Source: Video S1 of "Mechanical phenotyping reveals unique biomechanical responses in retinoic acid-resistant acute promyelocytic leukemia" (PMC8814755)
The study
The authors use mechano-node-pore sensing, a microfluidic method that squeezes single cells through a narrow channel and reads an electrical current, to compare the mechanics of patient-derived leukemia cell lines that differ in their sensitivity to the drug all-trans retinoic acid (ATRA).

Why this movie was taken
It illustrates how the device works. An AP-1060 cell (line from a patient with ATRA resistance; no drug treatment is stated for this movie) is filmed at the exit of the contraction segment. Single greyscale view, no fluorescent marker mentioned. Stated widths: contraction segment 7 µm, wide node 85 µm, recovery segment 13 µm; by relative width, the narrower channel on the left should be the contraction segment and the one on the right the recovery segment. The curved dark lines inside the node are not explained. Flow is pressure-driven (100 mbar). Filmed at 1500 frames per second, played at 50; no clock or scale bar is visible.

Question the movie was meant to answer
What shape does the cell have when it leaves the contraction segment, and does that shape change afterwards?

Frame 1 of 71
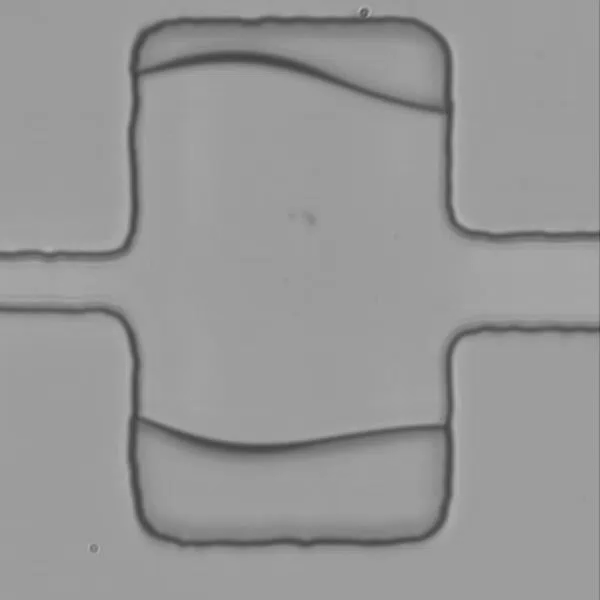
The AP-1060 cell, an acute promyelocytic leukemia blast, has not yet come into view; the contraction segment, node and recovery segment hold only fluid, with no cell outline in any of them. A faint speck in the node is far too small and indistinct to be a leukemia cell, and is probably debris.

Promyelocytes are typically well over 7 µm across, so pressure-driven flow should force the cell to narrow and lengthen in the contraction segment, the narrower channel on the left. The actin cortex beneath its membrane, the cytoplasm and the large nucleus all resist that squeeze, the nucleus usually being the stiffest part. When the walls let go at the 85 µm node, elastic elements can spring back at once, while viscous flow and cytoskeletal rearrangement delay the return. The movie therefore probes how much deformation the cell carries out and whether it loses it on the way to the 13 µm recovery segment.

At 1500 frames per second, 71 frames cover about 47 ms, enough for passive recoil but too short for gene expression or much active remodelling. The curved lines across the node may be menisci of trapped air, which would narrow the stream carrying the cell, but this is a guess.

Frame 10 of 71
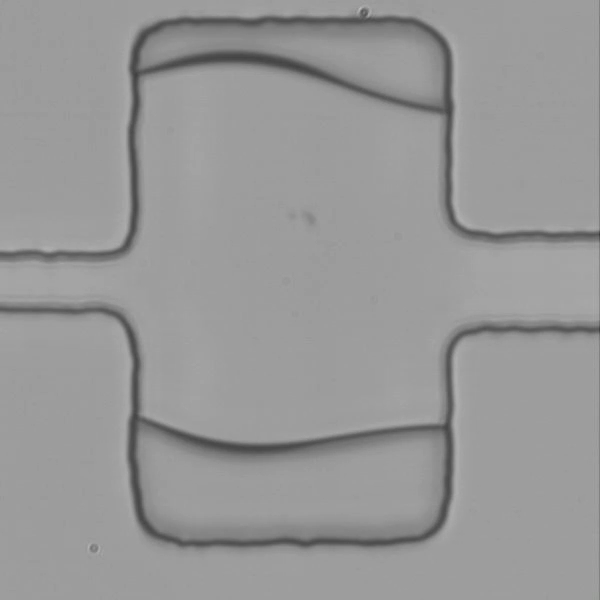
The AP-1060 cell is still upstream and out of view: over these 6 ms no cell outline appears in the visible last stretch of the contraction segment, in the node or in the recovery segment. If it is already in the channel, it is probably still held under compression there, but its shape and speed cannot be read yet, so nothing so far bears on its recoil.

The speck in the node has not moved, so it is not a particle carried by the stream; it is more likely stuck to the device or lies in the optics, and it cannot be used to judge the flow. The curved lines also hold their shape and position, which fits pinned menisci but does not prove it. The surroundings the cell will enter are therefore steady, so a shape change seen later is unlikely to come from moving boundaries.

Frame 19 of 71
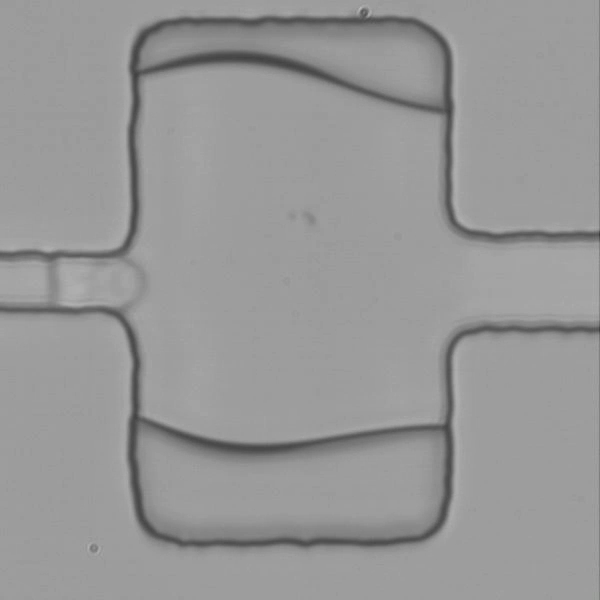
The AP-1060 cell is now starting to leave the contraction segment, still squeezed into a bullet. It fills the 7 µm channel from wall to wall and, scaled to the stated widths, is about 15 µm long, roughly twice as long as wide. The leading end is a rounded cap that just pokes into the node, while the trailing end is nearly flat across the channel. The cap was already rounded inside the channel, so it is not recoil.

This asymmetry probably arises because driving pressure pushes on the rear while the walls drag on the sides, with cortical tension rounding the free front. A faint curved contour inside the front could be the nucleus, though unstained it cannot be identified.

The cell advances about 7 µm per frame (roughly 10 mm/s) without obvious slowing, so it is not stuck at the exit. Its front has not yet widened; with most of the body still confined, recovery cannot be judged.

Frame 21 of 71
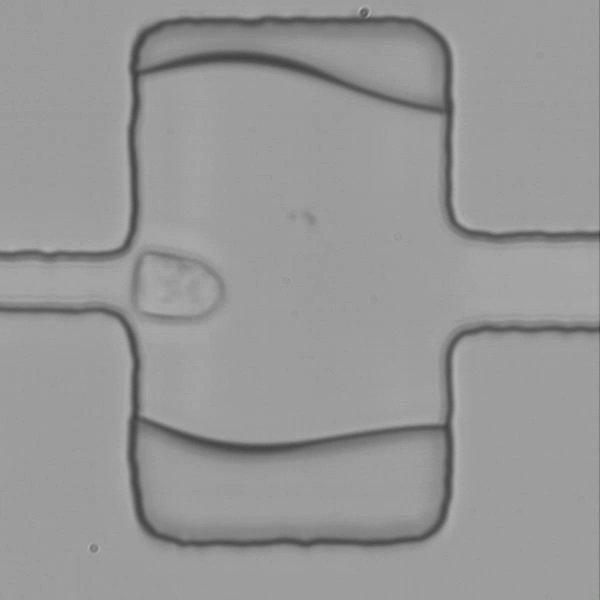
The AP-1060 cell has come free of the contraction segment and is already widening, but it keeps the bullet shape imposed there. Within 1.3 ms its greatest width rises to about 11 µm, while its length stays near 15 µm, so it is now roughly 1.3 times as long as wide. The front broadened first, while the flat rear was still held between the walls; the rear then widened too but kept its corners.

Such speed fits passive elastic spring-back of the cortex and cell body. The flow probably helps: it spreads at the exit, and the cell slows from about 7 to 6 µm per frame, which would push it broader. Widening without clear shortening suggests the cell also changed in depth, which this view cannot show.

The persistent corners suggest that slower viscous relaxation remains. The interior is mottled, perhaps with granules and nuclear texture, but no distinct nucleus can be followed.

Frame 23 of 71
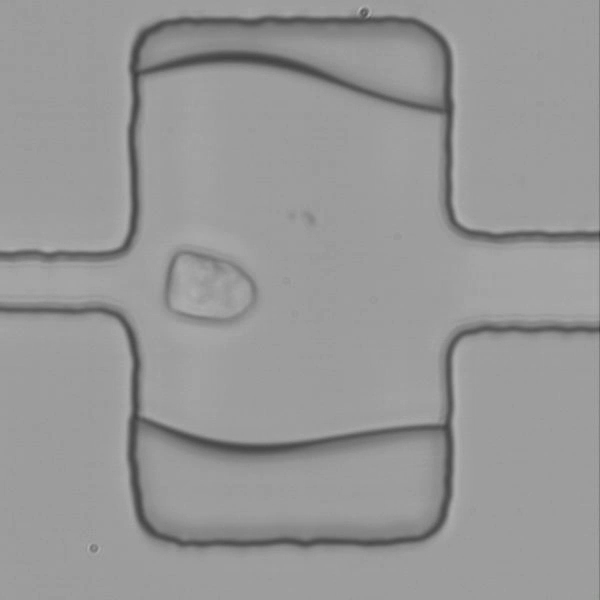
The AP-1060 cell has spent most of its fast spring-back and now drifts as a bullet, although its rear is beginning to soften. Over 1.3 ms its length stays near 15 µm and its width about 11 µm, so it remains about 1.4 times as long as wide. The flat rear starts to bow outward slightly and its two corners become a little less sharp. The slightly wider outline reflects mostly about 4° of tilt, probably from uneven drag across the stream. A dark patch beneath one flank keeps its place in the cell, so no churning of the interior is visible.

The remaining deformation is probably held by viscous cytoplasm, the nucleus and a cytoskeleton that has not rearranged. In other work, T cells pushed out of a micropipette took one to two minutes to become round (PMC10225623), whereas the viscosity and stiffness of HL-60 leukemia cells in fast flow imply a response time near 10 ms (PMC6346011).

The cell slows from about 3 to 2 µm per frame as the stream spreads, yet does not clearly broaden, so deceleration alone is having little effect on its shape here.

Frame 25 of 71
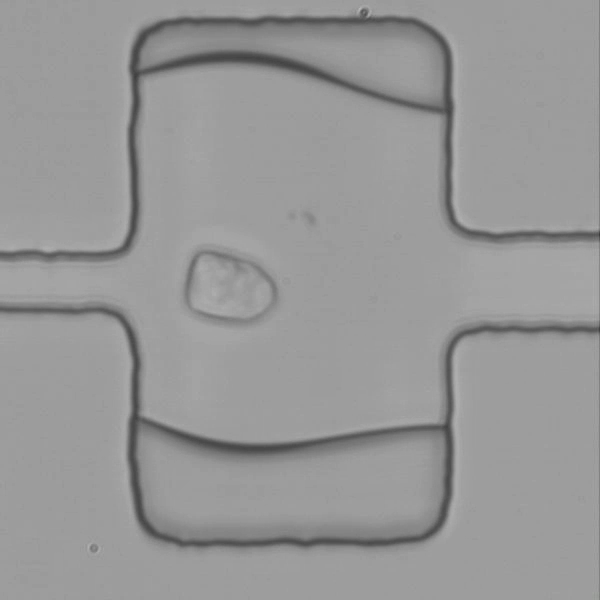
The AP-1060 cell keeps its bullet shape as it coasts deeper into the node, but it goes on rounding slowly. In this 1.3 ms it changes from about 1.42 to 1.41 times as long as wide, the two rear corners blunt from a radius of roughly 2.0 to 2.2 µm, and the flat rear bows out a little more. The change in length and width is close to the uncertainty of the outline, while the softening of the corners is clearer. Sharp corners should relax first, because cortical tension acts most strongly where the surface curves most.

The cell turns by about another degree, and the dark patch beneath its flank turns with the corners. Cortex and interior thus appear to move as one body, rather than the cell flowing internally like a liquid drop. Cytoplasmic viscosity and the deformed nucleus and cytoskeleton probably slow the recovery; contact with the roof or floor could also contribute, but the depth is not visible.

The cell keeps slowing, from just under 2 to about 1.5 µm per frame. The braking stream would squeeze it lengthwise, so it may help the rounding a little.

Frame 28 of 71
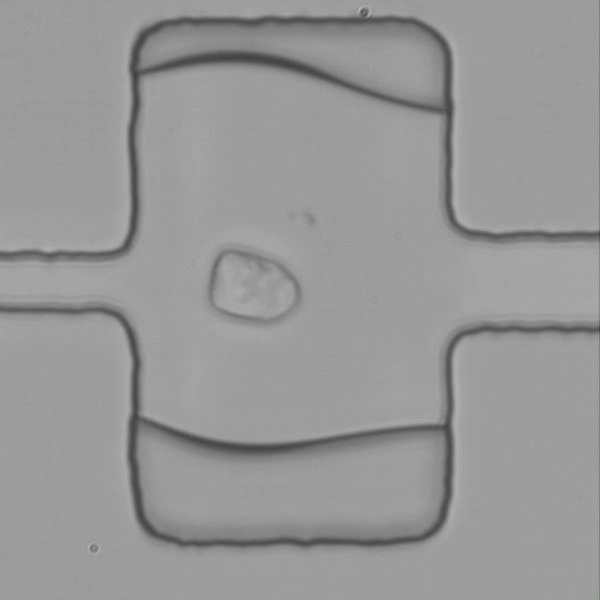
The AP-1060 cell still carries the shape imposed by the contraction segment roughly 5 ms after it came free, and it is losing that shape only slowly. Over these 2 ms it stays about 15 µm long and 11 µm wide, with a flattish rear, both rear corners and a tapered nose, while its length falls from about 1.41 to 1.40 times its width. The step is small, but it continues the direction seen before. Slow relaxation is therefore under way; whether it would run to a round cell, or stop at a lasting deformation, cannot be told yet.

The cell's slowing is levelling off at about 1.2 to 1.3 µm per frame (near 2 mm/s), so the stream around it has probably almost finished spreading. With little stretching or braking now acting on the cell, ongoing flow becomes a weaker explanation for the persistent corners, and internal resistance a stronger one. Hidden contact with roof or floor remains possible. The cell tilts perhaps another degree, and its dark patch and mottling travel with it, still showing no internal churning.

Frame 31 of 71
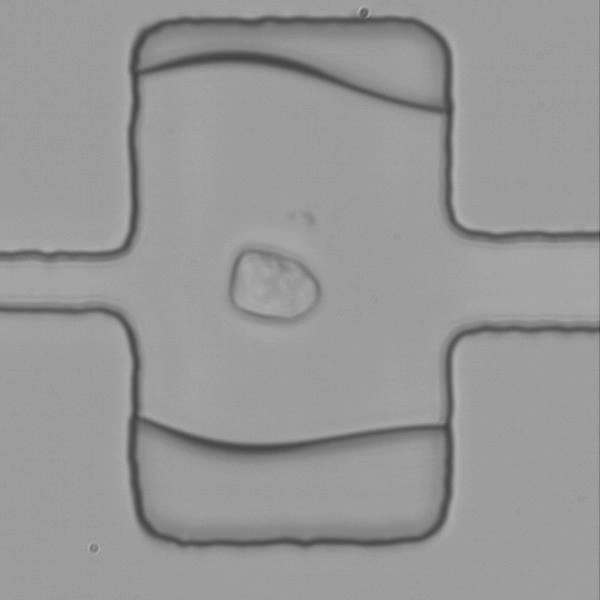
The AP-1060 cell continues its slow rounding almost 7 ms after release. Over these 2 ms it goes from about 1.40 to 1.39 times as long as wide, and the rear corners blunt slightly further, though its overall form is still a bullet about 15 µm long and 11 µm wide with a tapered nose. Cortical tension and stored elasticity are probably still pulling the corners round, against cytoplasmic viscosity and the resistance of the nucleus and cytoskeleton.

The cell is now nearing mid-node and moves about 1.1 µm per frame (roughly 1.6 mm/s), only slightly slower than before. It is therefore in the gentlest flow so far and is no longer turning, and its dark patch and mottling keep their places. Rounding that goes on while braking has almost ceased points to the cell itself rather than the stream. How far the recovery would run remains unknown, and roof or floor contact cannot be excluded.

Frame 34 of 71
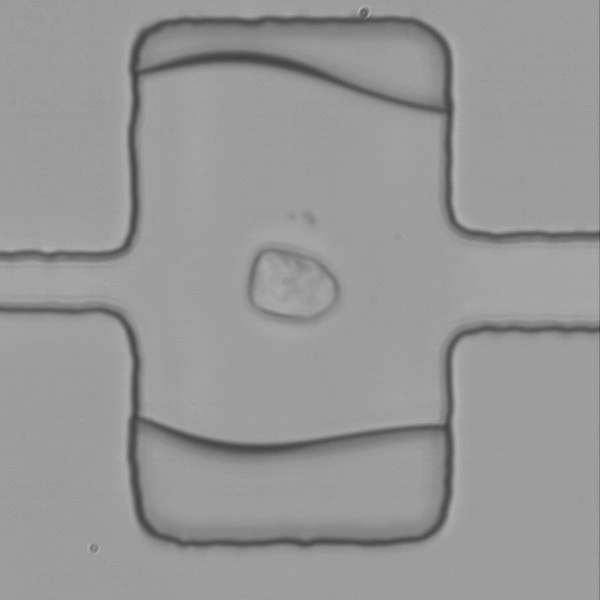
The AP-1060 cell reaches mid-node, about 9 ms after release, still a bullet but measurably rounder than when it came free. In these 2 ms it changes from about 1.39 to 1.38 times as long as wide, a small step in the same direction as every earlier one; since release the ratio has fallen from 1.42. Its tilt is steady, and the dark patch stays put beneath the flank. Losing only about a tenth of its excess length over width in 9 ms means that full rounding, if it comes, would take many tens of milliseconds. Epithelial cells tested by the same method fell into groups recovering at once, within 40 ms, or later (PMC5958920).

The cell now drifts at a nearly constant 1 µm per frame (about 1.5 mm/s), so the flow is barely braking or stretching it. This is close to the fairest test of unforced recovery the node offers: further on, the stream should narrow and speed up toward the recovery segment, and any later elongation could come from the flow rather than from the cell itself.

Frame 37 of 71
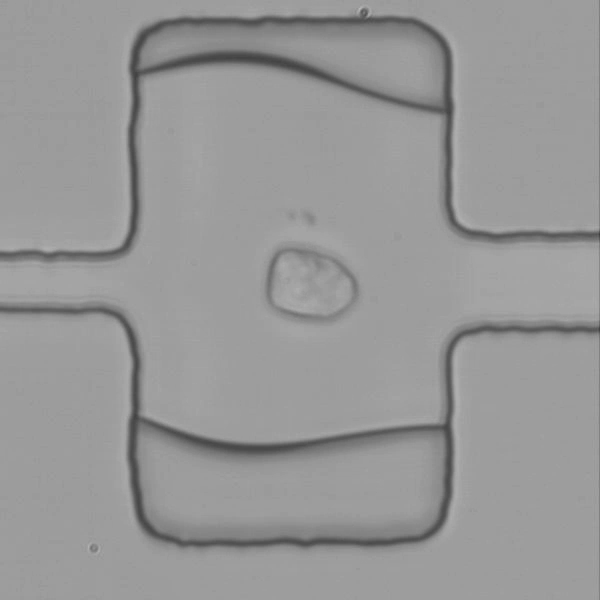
The AP-1060 cell, now just past mid-node and about 11 ms after release, keeps rounding slowly in almost unforced conditions. Over these 2 ms it goes from about 1.38 to 1.36 times as long as wide, with the rear corners still blunting and the tapered nose retained. The dark patch keeps its place beneath the flank.

The cell moves about 1.0 µm per frame (roughly 1.5 mm/s), almost as before, so it is not yet being drawn faster toward the recovery segment. The fluid is therefore probably neither stretching nor compressing it much, and the continued rounding is most likely the cell's own relaxation. Its slowness favours resistance within the cell, probably from viscous cytoplasm, nucleus and cytoskeleton, over flow holding the shape, although hidden contact with the roof or floor could still contribute. Its tilt, about 16° near mid-node, has begun to lessen by about a degree.

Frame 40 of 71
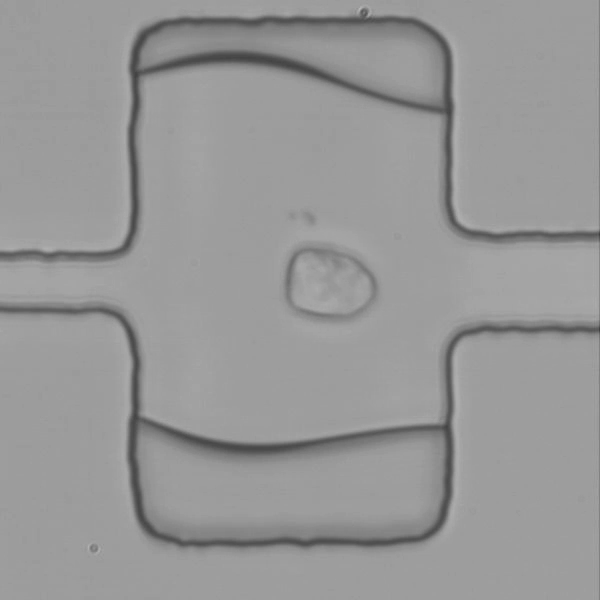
The AP-1060 cell, now about 13 ms after release and moving into the downstream half of the node, is rounding slowly and beginning to swing back into line with the stream. Over these 2 ms it goes from about 1.36 to 1.35 times as long as wide, and its long axis turns by about 2° toward the flow direction. The rear corners are visibly softer than soon after release, though still recognisable, and the nose remains tapered and off-centre. The dark patch and mottling turn with the outline, so cortex and interior still move together.

The cell advances about 1 µm per frame (roughly 1.5 mm/s), within measurement error of its earlier speed. The turn is probably the first sign of the converging stream, which tends to line up a long body with the flow. Such a stream would lengthen the cell rather than shorten it, so the continuing rounding must come from the cell, probably paced by viscous cytoplasm, nucleus and cytoskeleton. Contact with the roof or floor could still slow it.

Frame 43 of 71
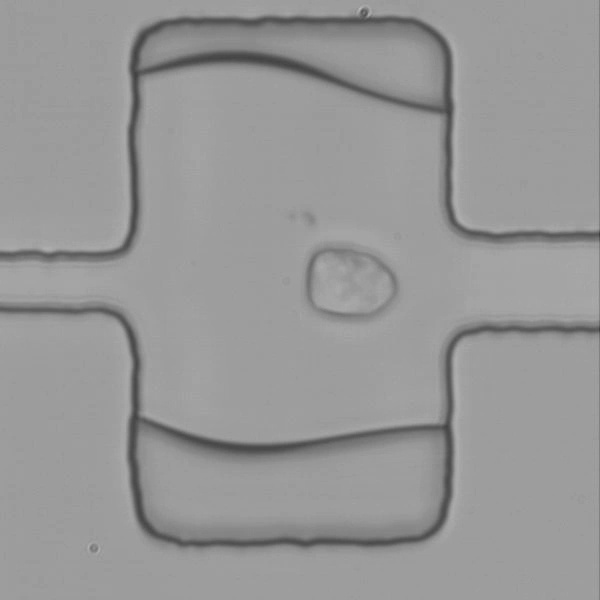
The converging stream is now turning the AP-1060 cell into line, about 15 ms after release. Its long axis swings nearly 3° toward the flow direction in these 2 ms, and the cell drifts slightly toward the stream's midline. The dark patch turns with the softened rear corners and off-centre nose, so cortex and interior still rotate as one body.

The cell now advances about 1.1 to 1.2 µm per frame (roughly 1.7 mm/s), slightly but steadily faster than just past mid-node, and its nose is about 9 µm from the recovery segment. It does not lengthen or narrow, and stays about 1.35 times as long as wide, against 1.42 just after release. Its slow rounding has therefore become hard to detect in this interval, either because the relaxation is fading or because the stream's pull has begun to oppose it. The nearly unforced part of the test is ending.

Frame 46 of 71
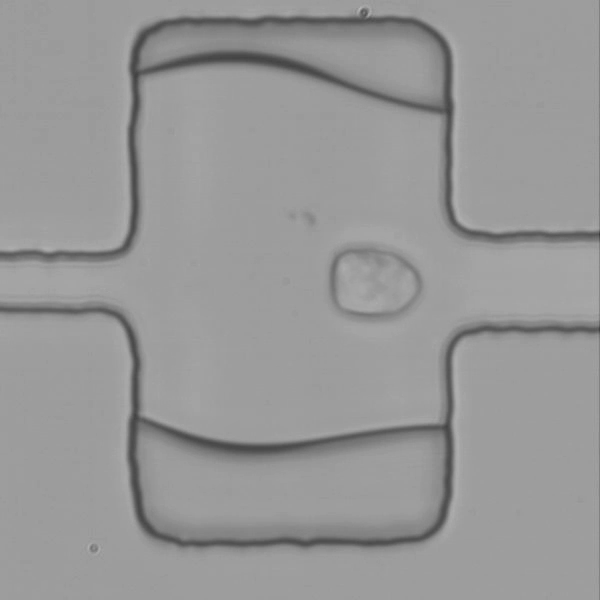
The stream converging on the recovery segment is now drawing in the AP-1060 cell and aligning it. It advances about 1.3 to 1.4 µm per frame (near 2 mm/s), up from about 1.1, and its long axis swings another 3 to 4° toward the flow, clearly more than the uncertainty of the outline. Its nose is within about 5 µm of the segment.

About 17 ms after release the cell is still longer than wide and blunt at the rear, but its ratio of length to width has drifted down from 1.42 to about 1.34, and the rear corners have blunted from a radius of roughly 1.8 to 2.6 µm. It has thus lost nearly a fifth of its excess length over width since release. The dark patch and mottling turn by the same amount as the outline, so cortex and interior still move together.

The nearly unforced test of recovery is over. Viscous cytoplasm, nucleus and cytoskeleton probably limited the relaxation so far, but any narrowing or lengthening from here could come from the flow.

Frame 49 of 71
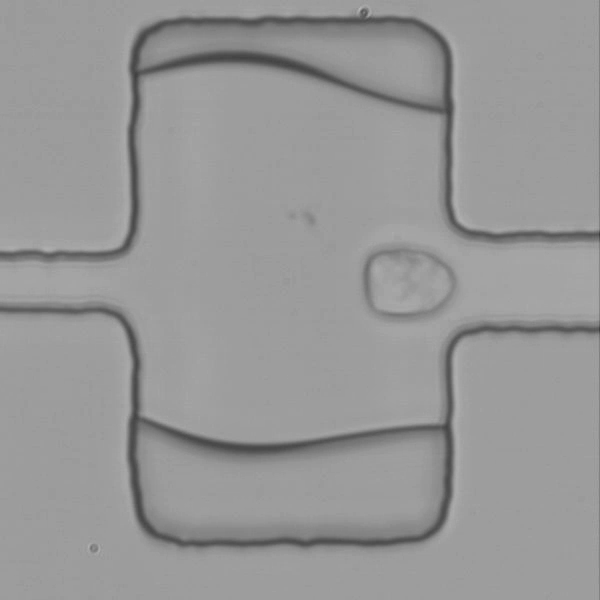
The converging stream is now clearly pulling the AP-1060 cell toward the recovery segment. Its advance rises from about 1.5 to 2.2 µm per frame (roughly 3 mm/s), confirming the earlier hint of acceleration, its long axis swings another 4° to lie almost along the flow, and its nose just enters the segment's rounded mouth.

The cell resists this pull. A patch of fluid whose speed rose by nearly half would stretch by about the same fraction, yet front and rear advance almost together, so the cell remains about 15 µm long, 11 µm wide and 1.34 to 1.35 times as long as wide. Its slow rounding has stopped, probably because the pull now balances it. The stiffness and viscosity of cortex, cytoplasm and nucleus probably outweigh the fluid's pull.

About 19 ms after release, the blunt rear, its softened corners and the dark patch persist. Flow now favours elongation, so this interval says little about free recovery. At this width the cell should clear the 13 µm segment's side walls.

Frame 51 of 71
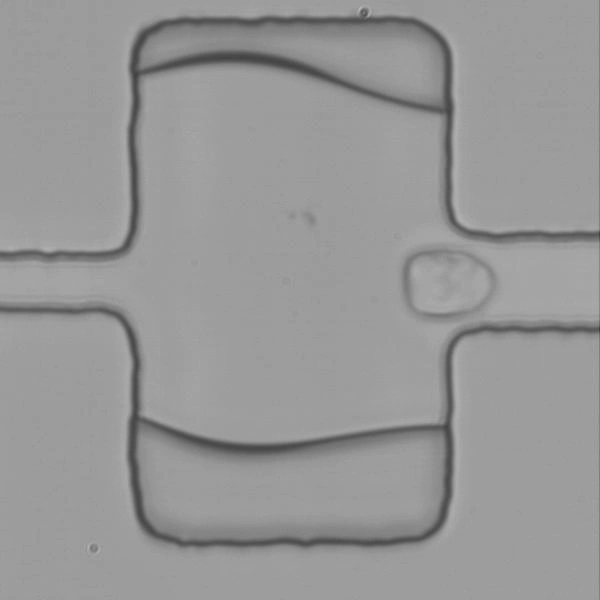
The AP-1060 cell is being swept into the recovery segment with its bullet shape essentially intact. Its advance climbs from about 2.8 to 3.8 µm per frame (roughly 4 to over 5 mm/s), about half its body is now inside the mouth, and its long axis lies along the flow. Front and rear still move almost together, so the cell stays close to 15 µm long and 11 µm wide, but its ratio of length to width edges up from about 1.35 to 1.36, the first reversal of its slow rounding.

If the medium is about as viscous as water, this speed gradient would pull with only a few pascals, whereas HL-60 leukemia cells have an apparent modulus near 400 Pa (PMC6346011). That mismatch probably explains why the cell elongates by no more than about a percent. By the same reasoning, the much gentler mid-node flow was unlikely to be what held the bullet shape.

About 20 ms after release, the blunt rear, both softened corners and dark patch persist. The side walls do not visibly touch the cell, leaving around 1 µm of clearance on each flank.

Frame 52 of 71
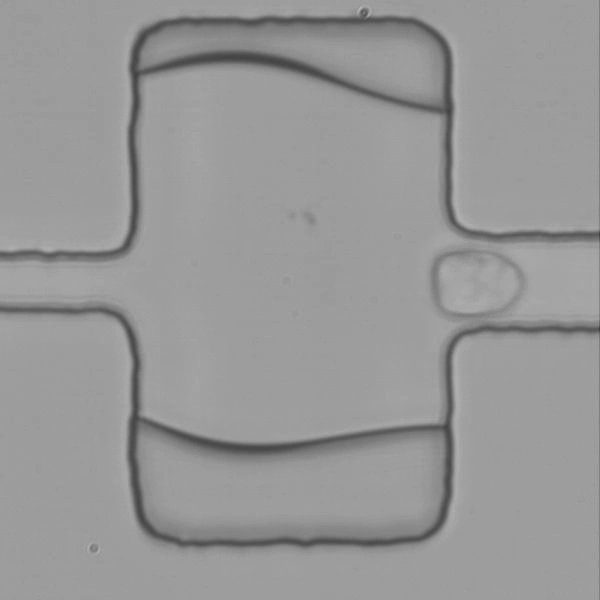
The recovery segment's fast stream is carrying in the AP-1060 cell almost as a solid body. In this single 0.7 ms step the cell advances about 4.7 µm (roughly 7 mm/s), its fastest step since it came free. About four-fifths of it is now past the mouth, and only the blunt rear still lies in the node.

The cell reaches about 1.37 times as long as wide, up from just under 1.35 before it entered the mouth. It is thus about 1% longer and 1% narrower than then, in the direction the accelerating flow would pull. This last step alone is within the outline's uncertainty, and motion blur could add to the length, but the rise over several frames is larger than the scatter and is probably a real, slight stretch. The cell's internal resistance still keeps deformation minimal.

Nearly 21 ms after release, the blunt rear and tapered nose persist, with the dark patch still beneath the same flank. The side walls remain clear of the cell, so it is entering without a visible second squeeze.

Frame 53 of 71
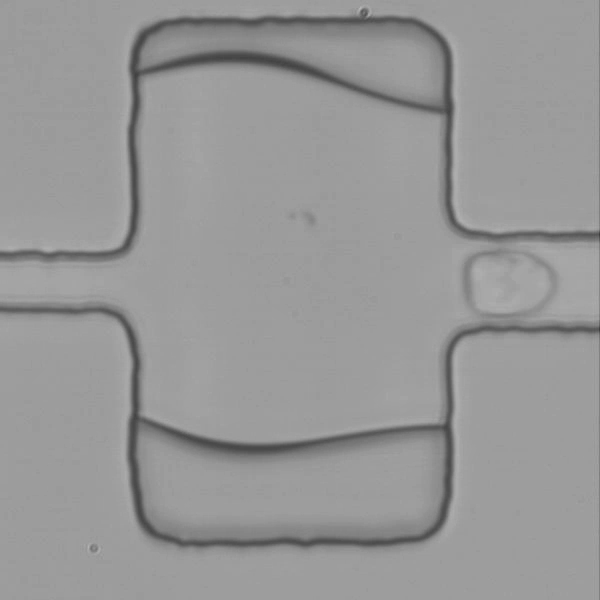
The AP-1060 cell is now almost fully inside the recovery segment, and the stream's pull is fading. The cell advances about 5.4 µm in this 0.7 ms step, only about a tenth farther than in the last one, after a jump of about a quarter. Its acceleration is therefore levelling off, probably because the whole body now rides at close to the segment's steady speed. Its slight stretch has stopped growing: it is about 1.365 times as long as wide, no more than a step before. Motion blur would be greater at this higher speed, so the earlier rise was probably not blur alone.

Over 21 ms after release, the flattened rear and tapered nose persist, with the dark patch beneath the same flank. Cytoplasm, nucleus and cytoskeleton probably still carry the imposed deformation forward. The cell keeps about 1 to 1.5 µm of clearance from each side wall, so the segment is not squeezing it sideways.

